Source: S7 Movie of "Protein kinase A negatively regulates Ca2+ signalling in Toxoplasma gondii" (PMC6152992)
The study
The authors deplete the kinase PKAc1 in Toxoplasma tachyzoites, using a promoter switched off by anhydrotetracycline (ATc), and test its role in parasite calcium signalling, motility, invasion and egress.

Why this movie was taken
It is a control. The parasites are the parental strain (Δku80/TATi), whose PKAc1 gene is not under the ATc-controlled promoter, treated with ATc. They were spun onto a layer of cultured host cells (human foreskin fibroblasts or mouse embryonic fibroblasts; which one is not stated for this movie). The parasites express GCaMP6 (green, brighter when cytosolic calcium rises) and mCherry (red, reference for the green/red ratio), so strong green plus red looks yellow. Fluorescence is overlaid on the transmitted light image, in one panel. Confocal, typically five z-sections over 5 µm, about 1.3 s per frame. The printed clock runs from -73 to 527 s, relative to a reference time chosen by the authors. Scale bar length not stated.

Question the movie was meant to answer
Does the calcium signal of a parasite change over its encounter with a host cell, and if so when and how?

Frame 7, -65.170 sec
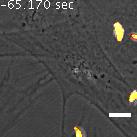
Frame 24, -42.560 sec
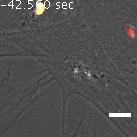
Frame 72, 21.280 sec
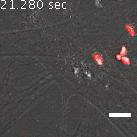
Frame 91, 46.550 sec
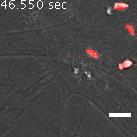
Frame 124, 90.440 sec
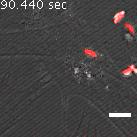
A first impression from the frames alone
Entry movement appears to continue after cytosolic calcium has already fallen. Seen: the notes put the GCaMP6 collapse at 10.6-14.6 s. In the sheets the parasite still has strong GCaMP6 at 12.0 s, is mCherry-dominated with about half its body still refractile at 21.3 s, and has almost no refractile part left by 29.3 s. Most of the apparent passage into the host, and the advance along its own axis, therefore happens with GCaMP6 near its floor. Established: calcium triggers microneme secretion and the actin-myosin motor. Inference: calcium may be needed to start the programme but not to sustain penetration, because adhesins are already secreted or phosphorylations outlast the signal. Alternatives are a local apical calcium pool hidden in the whole-cell signal, or help from host membrane. This is one cell, and no junction is resolved.

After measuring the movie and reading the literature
Parasite's calcium signal drops while it enters
In this control movie one Toxoplasma parasite makes most of its visible entry into a host cell after its displayed calcium signal has fallen, but this order held in only one of three parasites measured, and the paper's own trace of this cell already shows the fall before completed invasion.

The decisive test, clamping calcium once a marked junction has formed, cannot be done on these movies, and the order that prompted the finding holds in only 1 of 3 parasites measured. That comes first.

What is seen is sound for the one cell. Toxoplasma glides with high calcium, and calcium drives the secretion and motor activity thought to carry it inward. Here the green signal falls from 56 to 6-8 between 10.6 and 14.6 s while red is steady. The bright look of an extracellular body is then lost from the front backwards, an edge crossing it at about 14-24 s, and the parasite advances most of a body length. Calcium is half down at 13.3 s, refractility at 18.6-21.3 s under every threshold tried.

The wording 'near its floor' is too strong. Green is clipped high and cut low in the display. The authors' ratio for what matches this cell is roughly 70% at 16 s and 40% at 25 s, so entry overlaps the second half of the fall and proceeds at reduced, not absent, calcium. Some insertion before 13 s also cannot be excluded.

Other movies speak against a fixed order. In S8 a constriction sweeps the body from about 8 to 21 s exactly as the signal falls; in S10 entry seems to come first, with calcium half down at 16 s, though that movie is heavily clipped. The two are PKAc1 lines without ATc, so only one parental cell was measured.

The paper's traces already carry the main point. Fig 5Aii puts completion of this cell at 53 s, after the fall, and all 20 parental arrows in S6 Fig stand at or below about half maximum; in the untreated knockdown 4 of 12 stand mid-fall. The arrows are loose, so these counts flatter the claim. The text dates the drop 10-20 s from the beginning of invasion yet summarises it as shortly after completion.

Mechanism is untested. PKAc1-depleted parasites mostly complete entry with calcium high (about 21 of 26 above half maximum), at unchanged speed, so the fall is not required. Whether high calcium is dispensable for finishing is open; gliding parasites also dip to about a third of their maximum, and that later invasion steps are calcium independent is an existing assumption.

What remains is a small, ordinary refinement: shutdown occurs around entry, with variable offset. Raw ratio data with a junction marker would settle it.

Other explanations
1. Fall and entry are simultaneous in this cell too and the lead is a display effect: about 0.4 (compatible with the main explanation). For: authors' ratio falls about 13-25 s; S8 is simultaneous. Against: the 5-8 s lag survives all mask and refractility thresholds, though none of these restores the clipped green.
2. Already partly inside by 10 s, later change being settling: about 0.15. For: authors a check s 'invading'; slow axial movement starts about 9 s. Against: ordered front-to-rear sweep with nearly a body length of advance, in a time close to the paper's roughly 16 s invasion.
3. Local apical calcium pool drives entry: about 0.1, not testable at this resolution. The drop looks uniform in S7; in S8 the front dims first.
4. Host-driven uptake finishes entry: about 0.05, not testable.
5. Focus loss or bleaching: about 0.03. Red stays 183-202 while green falls.
6. Ordinary motility at a calcium trough: gliding parasites span mean minimum about 0.24 to maximum about 0.7 in parental +ATc (S11 Fig), so moving at about a third of maximum may not be special to entry. About 0.3, overlaps the main explanation.

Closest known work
Nearest: PMC6152992 (source, opened). Same cell, same fall between start and completion of invasion, plotted; what is left is only a direct measure of body entry against the fall in three cells, with three different orders, and the undrawn inference.
PMC6168857 (TgFER2, opened): says later stages of invasion are considered calcium independent and shows an entry complete in 20 s; no calcium trace through penetration in the passages read.
PMC6563121 (opened): PKA reduces cytosolic calcium upon host cell entry, citing Jia 2017 and the source.
PMC12611264 (opened): cites Lovett and Sibley 2003 and Borges-Pereira 2015 for calcium oscillations in motile parasites; those originals were not opened and may describe the fall at entry.
PMC4850295, PMC5349149 (opened): calcium sensors in Toxoplasma, no trace through entry in the passages read. PMC12549874: seen in search only.

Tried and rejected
Against the reading: S8 simultaneous and S10 reversed; authors' ratio still about 40-70% during the S7 sweep; mutants enter with calcium high. G/R ratio rejected: red and green are clipped and the transmitted image is in all channels. Refractility failed as an entry measure in S8 (half-times scatter 4-29 s, since the body stays refractile inside), so the constriction and travel were used there. S10 is weak: bright background, up to 62% of target pixels clipped green, a rear tip bright to about 22 s, half-time unstable at the highest threshold. Tracks of S9 and S11 not made; S12 not opened. Ten searches found no paper plotting calcium against internalised fraction.

